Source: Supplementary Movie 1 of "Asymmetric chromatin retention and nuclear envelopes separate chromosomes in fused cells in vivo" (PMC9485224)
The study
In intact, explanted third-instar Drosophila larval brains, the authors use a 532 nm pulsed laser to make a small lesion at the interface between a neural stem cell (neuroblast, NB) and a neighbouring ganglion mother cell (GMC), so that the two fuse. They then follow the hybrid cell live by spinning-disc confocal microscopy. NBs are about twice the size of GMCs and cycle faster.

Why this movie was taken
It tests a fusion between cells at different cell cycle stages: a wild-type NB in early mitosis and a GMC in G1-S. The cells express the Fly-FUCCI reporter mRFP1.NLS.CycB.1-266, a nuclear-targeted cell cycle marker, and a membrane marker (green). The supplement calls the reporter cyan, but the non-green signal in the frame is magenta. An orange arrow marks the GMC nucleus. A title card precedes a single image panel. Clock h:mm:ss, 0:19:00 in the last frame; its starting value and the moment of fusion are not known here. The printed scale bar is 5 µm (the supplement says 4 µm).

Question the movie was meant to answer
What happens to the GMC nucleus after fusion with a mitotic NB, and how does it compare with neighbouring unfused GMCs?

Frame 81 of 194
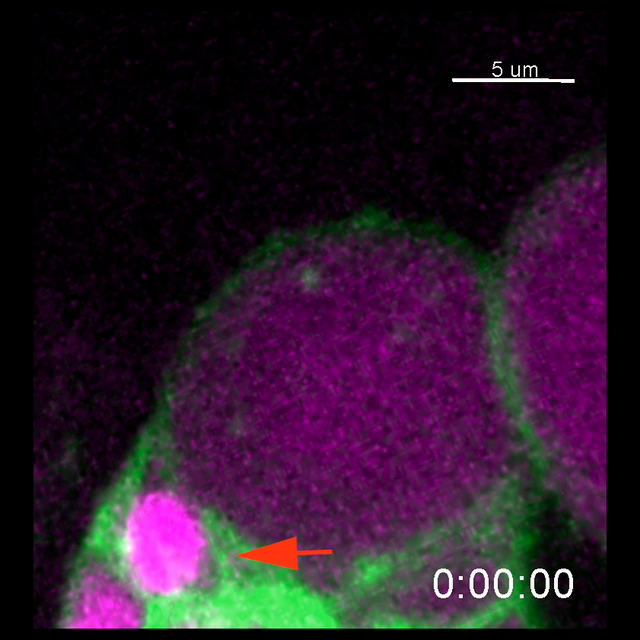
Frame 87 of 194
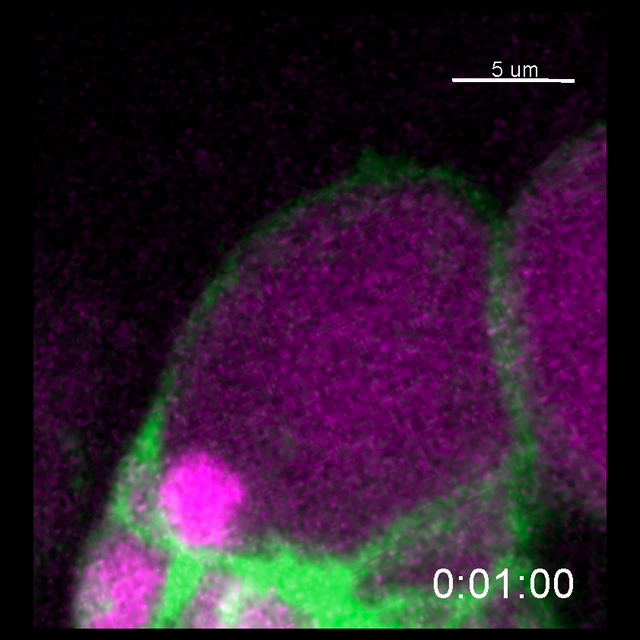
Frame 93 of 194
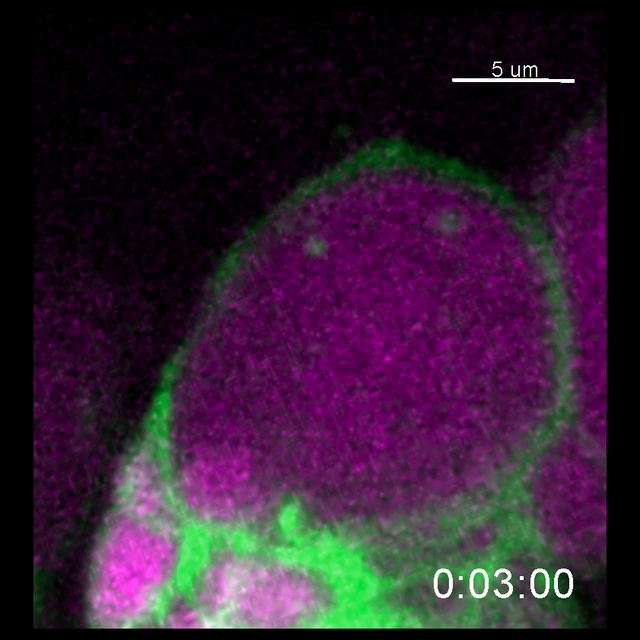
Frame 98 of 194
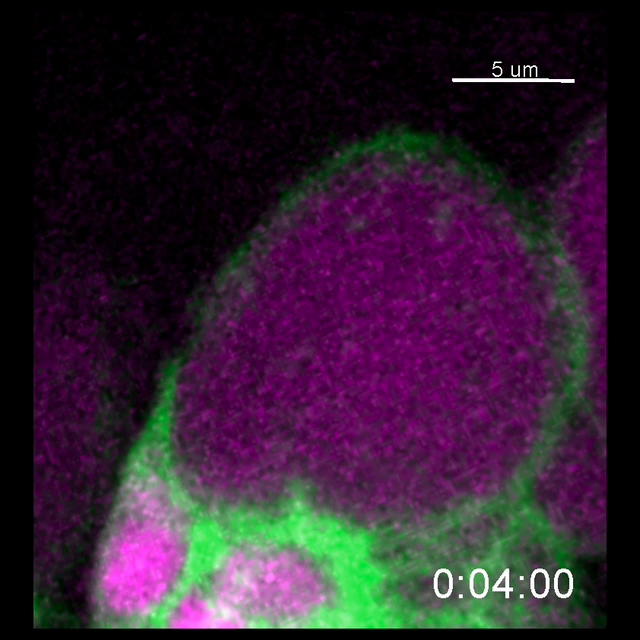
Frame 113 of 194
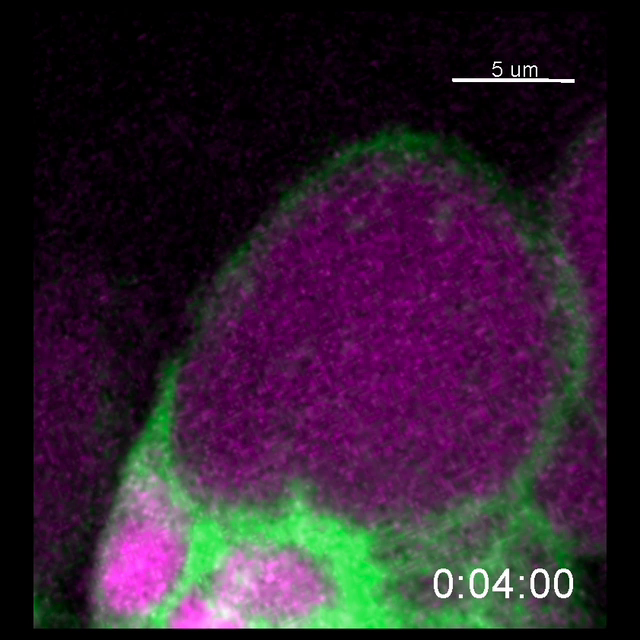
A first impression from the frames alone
The fused GMC nucleus loses its reporter within minutes while neighbouring GMC nuclei and the hybrid cytoplasm keep theirs. The nucleus is bright and compact at 0:01, dim and soft-edged at 0:02, a faint patch at 0:03 and gone by 0:04. Adjacent GMC nuclei stay bright, and the hybrid's own diffuse reporter does not fall. That combination argues against bleaching, tissue-wide change or APC/C destruction. It favours leakage through an envelope opened by the neuroblast's mitotic cytoplasm, meaning mitotic entry imposed out of turn on a G1-S nucleus. The markers show neither DNA nor lamin, so condensation is inferred.

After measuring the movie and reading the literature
Fused cell's small nucleus empties within minutes
In the one fly cell filmed this way, the nucleus of a resting daughter cell fused with a dividing neural stem cell loses its marker within about three minutes while two unfused neighbours keep theirs, as the authors themselves show and interpret as forced entry into division.

What cannot be tested comes first. There is one fused cell with this reporter, in one plane, with no lesion-only control, no interphase-neuroblast fusion and no DNA or envelope marker in the same cell. The cause of the loss is therefore inferred.

The loss itself is real. A neuroblast already in mitosis was fused by laser with a small ganglion mother cell (GMC) labelled G1-S. The GMC nucleus is saturated at 0:00 and 0:01, then falls to 229, 145 and 98 at 0:02, 0:03 and 0:04, against cytoplasm near 85. Once loss begins, the excess halves in roughly 0.5-0.8 min. Two of two measured unfused nuclei do not dim, so bleaching is excluded. A nucleus brightening just to the left is another cell, visible beside the first and behind membrane.

Cytoplasmic signal in the hybrid does not fall while the nucleus empties: 82 to 85 over 0:00-0:04. This size of rise would suit dilution, but a central region had already risen by as much before the loss, background drifts up, signal falls from 0:05, and no outward gradient was resolved. So the mass balance permits leakage without proving it.

Timing favours a permeabilised envelope. The neuroblast's own nucleus regains marker only from about 0:11, and normal fly neuroblasts lose their nuclear barrier at prometaphase while keeping a lamina (PMC8491657). In the one lamin hybrid, the GMC rim fades from 225 to 84 between 14:10 and 19:10 while an unfused rim goes from 192 to 171. Laser rupture is the main rival and remains open. Full mitotic entry is less secure: the paper reports that GMC chromatin usually fails to align after metaphase or later fusions, and its metaphase example stays round.

The first reader's degradation argument also rests on the reporter's identity. The movie description says cyclin B; the figure legend for this same cell says GFP.E2f1.1-230 with mCherry::CAAX, which fits the G1-S label and the two colours better. Then CRL4-Cdt2, not APC/C, is the protease to exclude, and local destruction is unlikely but not excluded.

None of this is a new finding. The Results state that G1-S GMCs fused with a mitotic neuroblast entered mitosis in contrast to neighbouring GMCs, Supplementary Fig 2g shows this cell minute by minute with arrows on the fading and the retained nuclei, and the reviewer reply repeats it. Added here: a one-cell rate, the limits of the leak test, and the labelling conflict.

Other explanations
1) Mechanical or laser rupture of the GMC nucleus: 15%. For: pulsed laser at this interface, no control, and leakage into cytoplasm would look identical. Against: nucleus still bright and compact at 0:01 after entering the NB, with loss starting a minute later; round GMC nuclei still visible after laser fusion in Supplementary Figs 1c,e and 3d-f, though with histone or Prospero markers that may stay bound. 2) Proteolysis: 7%. CRL4-Cdt2 if the reporter is E2f1, APC/C if CycB (established knowledge). Against: diffuse pool in the same cell does not fall over 0:00-0:04. The nuclear content is worth only about 2-5 levels of the hybrid, and the cytoplasm drift is that large, so the mass balance cannot exclude local destruction. 3) Focus or nucleus leaving the plane, as sole cause: under 5%. For: neighbouring cells clearly change plane. Against: fades in place with softening edge; Supplementary Fig 2g, rendered differently, shows the same fading. 4) Expulsion into the left-hand cell: under 2%. 5) Photobleaching: under 1%; 2 of 2 neighbours keep signal.

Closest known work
Nearest: PMC9485224 (source, opened): same cell, same observation, same conclusion; left over are a rough rate, an inconclusive mass balance and the reporter-label conflict. PMC8491657 (opened): in normal fly neuroblasts NLS::5GFP leaves at prometaphase and nucleoporins are lost while envelope and lamina persist; same mechanism, but the cell's own nucleus. PMC8823707 (opened): in chicken DT40 cells 3xGFP-NLS leaks while lamin B1 looks intact; normal mitotic entry. PMC8242027 (search abstract only): mitotic-cell fusion used to condense interphase chromosomes; same principle, different cells and read-out.

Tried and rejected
Automatic segmentation merged neighbouring nuclei; hand-placed discs used instead. Rigid registration was misled by static overlays at the first step and not used. The automatic search for the re-formed NB nucleus locked on to an unfused GMC late on; fixed regions used instead. Mass balance tried and judged inconclusive. Outward leak gradient sought, not resolved. A second reporter-filled nucleus in the hybrid after division was sought; only one large nucleus seen in this plane. Lamina values in Movie 14 before 13:20 vary with hand placement (153-252), and there the bright NB lamina also enters the disc, so only the late decline is used.

